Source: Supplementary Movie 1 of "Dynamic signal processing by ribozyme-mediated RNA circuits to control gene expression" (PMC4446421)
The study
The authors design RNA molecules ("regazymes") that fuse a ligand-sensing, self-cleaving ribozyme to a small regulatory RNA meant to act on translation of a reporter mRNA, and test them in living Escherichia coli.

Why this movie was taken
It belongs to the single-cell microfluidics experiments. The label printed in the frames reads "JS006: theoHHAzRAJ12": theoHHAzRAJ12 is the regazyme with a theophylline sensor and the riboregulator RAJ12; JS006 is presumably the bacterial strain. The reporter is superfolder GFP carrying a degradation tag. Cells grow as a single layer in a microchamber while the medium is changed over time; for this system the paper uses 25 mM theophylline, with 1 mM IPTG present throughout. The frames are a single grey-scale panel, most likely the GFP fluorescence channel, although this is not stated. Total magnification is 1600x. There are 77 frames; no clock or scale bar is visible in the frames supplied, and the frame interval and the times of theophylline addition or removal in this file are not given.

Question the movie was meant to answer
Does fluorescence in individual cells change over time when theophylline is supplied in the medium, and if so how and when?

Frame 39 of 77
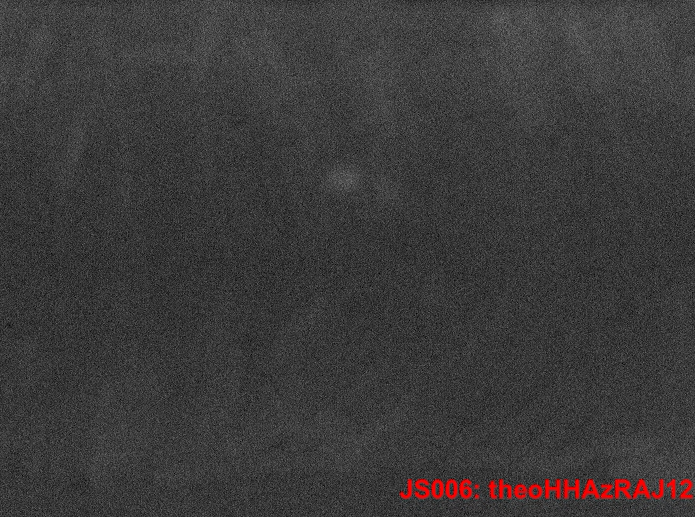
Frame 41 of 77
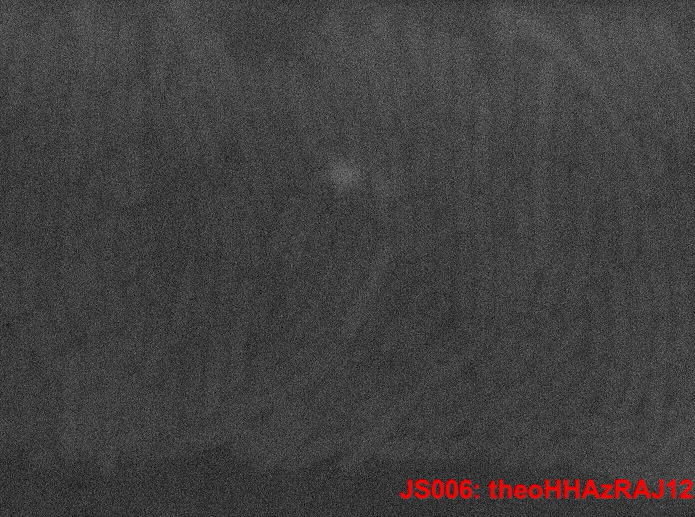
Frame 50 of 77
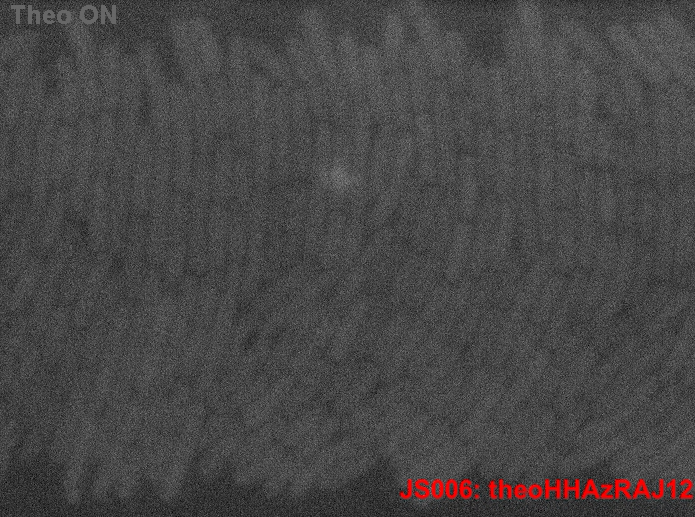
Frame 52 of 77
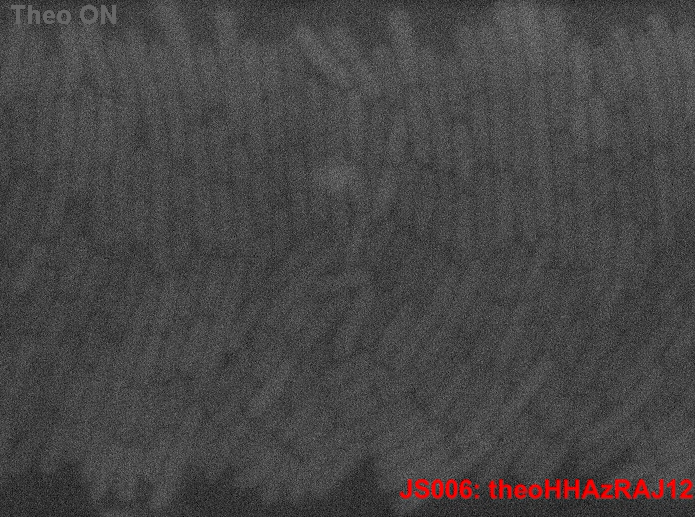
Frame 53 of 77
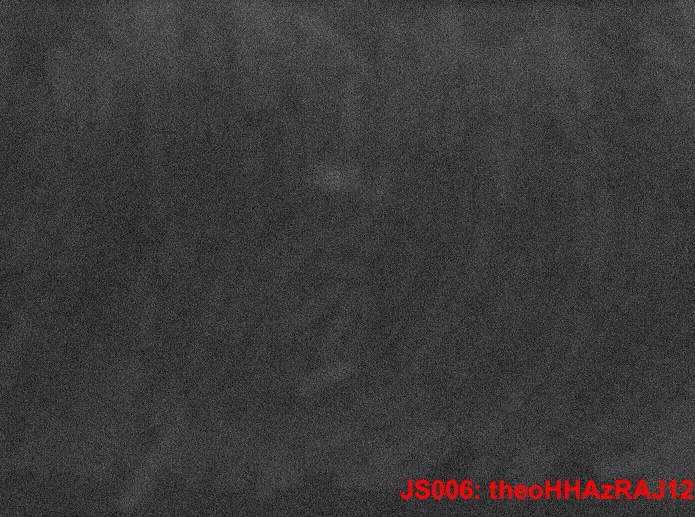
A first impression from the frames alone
Each theophylline withdrawal gives a one-frame collapse and a partial rebound. Seen: most of the layer's light above the cell-free strip vanishes in the frame where the label disappears. It returns to about half to two thirds within two to four frames, then fades slowly. This happens three times, while the fixed spot and the layer boundary stay similar. Established: tagged GFP lost by proteolysis and dilution should decline steadily, so turnover alone should not give a dip followed by recovery. Inference: a fast component lies over the slow reporter pool. It could be a volume or growth burst, a cytoplasmic pH change acting on GFP, or a change in autofluorescence as the drug leaves. A reproducible disturbance at the medium switch, such as pressure or focus, is not fully excluded.

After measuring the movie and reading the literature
Bacteria dim, then rebound, after drug washout
At all three theophylline washouts in this movie, a layer of sensor-carrying E. coli briefly becomes dimmer than its resting level, then brighter than it, then fades back; the source paper's own graphs already show the dip and bump although its text does not discuss them, and the cause is untested.

Escherichia coli carrying a theophylline-sensing RNA glow faintly through a short-lived GFP. The first reader saw the glow collapse when the drug label disappears and then partly return. The pixels confirm this at 3 of 3 withdrawals in one chamber. The layer centre falls below every settled drug-free frame before and after (3 of 3), and then peaks about 2 units above a fitted baseline, against an ON signal of about 10. Its return above the earlier resting frames holds in 2 of 3 events raw and 3 of 3 after strip subtraction. The effect is not uniform: edge rows undershoot less reliably (top 1 of 3, bottom 2 of 3). A fixed spot and the cell-free strip barely change, so lamp and exposure are not the cause.

The cause is untested. No mock switch in this strain, constitutive GFP, GFP-free strain or phase images are available. The stated argument for a separate fast component is weakened: GFP turnover takes about 12 min, while movie frames are about 33 min apart by inference from the 8 h cycle, so a collapse between two frames is expected. Yet Figure 6E, sampled faster, falls almost completely in one sample, which turnover alone does not easily give. The undershoot and overshoot also need explaining.

I favour, at about 40%, a physiological readjustment on leaving a growth-slowing drug. Cells hold their layout better with drug (0.29-0.46 against 0.19-0.27), but this contrast-matched difference overlaps under stronger degradation. Elsewhere, negligible growth inhibition is reported only up to 2 mM theophylline, and theory predicts transients after nutrient shifts.

Two rivals remain serious. Flow falls from 500 to 10 uL/h at each withdrawal. Movie 2 shows no dip or bump at 3 of 3 aTc withdrawals within a 5-8% limit, but its strain differs and its background steps, so it is a weak control. Oxygen or nutrient shortage in the crowded centre is the other: top rows lead the centre in 3 of 3 events, bottom rows in 2 of 3. A sister sensor with the same tag, strain, dye and drug shows no transient, which argues against dye optics but also against a general drug-release effect, unless its slow decay hides one.

The paper already plots the dip and bump in Figure 6E and in both chambers of Figure S17 at two withdrawals each, without comment in the text read. Its plotted trough reaches the resting level but does not clearly pass it, which speaks against the deeper dip seen here. The finding is real and repeatable, already visible in the source, and of modest interest.

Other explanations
1. Lamp, exposure or display change (under 3%): spot and strip constant.

2. Flow, pressure or focus disturbance at the switch (about 25%). FOR: inducer flow 500 uL/h, relaxation flow 10 uL/h, so every withdrawal changes flow; cells look blurred at dips. AGAINST: Movie 2 and Figure S18, same switching scheme, show none in 3 of 3, but that control is weak (other strain, background steps). A confluent layer's mean should not fall by defocus (established optics; not simulated).

3. Dye or theophylline optics (about 5%). AGAINST: strip does not brighten in ON; RR12 shows no prompt step with the same dye and drug.

4. Oxygen or nutrient shortage in the crowded centre, dimming flavin autofluorescence or delaying GFP maturation (about 20%). FOR: top rows lead the centre in 3 of 3, bottom rows in 2 of 3; total signal is weak. AGAINST: third event fails at the bottom; out-of-focus haze near the channel could contribute; oxygen not measured.

5. Cytoplasmic pH or volume shift on losing 25 mM solute (about 7%): expected to last seconds to minutes, not tens of minutes.

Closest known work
PMC4446421 (source, opened): nearest. Same construct, same dip and bump plotted in Figures 6E and S17. Left over: the sub-resting trough in the layer centre (3 of 3 events here) and the top-before-centre recovery (3 of 3), neither explained.

PMC9927458 (opened): theophylline riboswitches in E. coli MG1655 in LB; negligible growth inhibition at 2 mM or lower. Makes inhibition at 25 mM plausible but does not measure it; no withdrawal.

PMC10163005 (opened): theory of nutrient pulses in E. coli with undershoot and overshoot of proteome allocation. Same kind of transient; no drug, GFP sensor or crowded layer.

PMC6624017 (not opened): yeast monolayers forming nutrient gradients. Lead only.

Searches found no direct match for reporter undershoot after drug washout.

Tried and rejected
- Exposure change: rejected.
- Baseline-fit artefact: rejected for the centre by three fit orders and by direct comparison, 3 of 3; not rejected for edge rows (1 of 3 top, 2 of 3 bottom).
- Dye bleed-through: strip and Figure S20.
- Motion as growth: ON pairs degraded to OFF contrast; the difference survives at factor 0.7 but overlaps at 0.55 and vanishes at 0.4. Not a growth rate.
- Edge sharpness as focus test: too contrast-dependent.
- Edge-before-centre: earlier SD of 0.34 was too small; in 24 settled OFF frames it is 0.72.
- Movie 2 layer-minus-channel: negative in ON because the channel brightens more than the layer, so unusable for undershoot; layer alone used.
- Strip left of x=300: disturbed near frames 57-62; x 260-380 used.

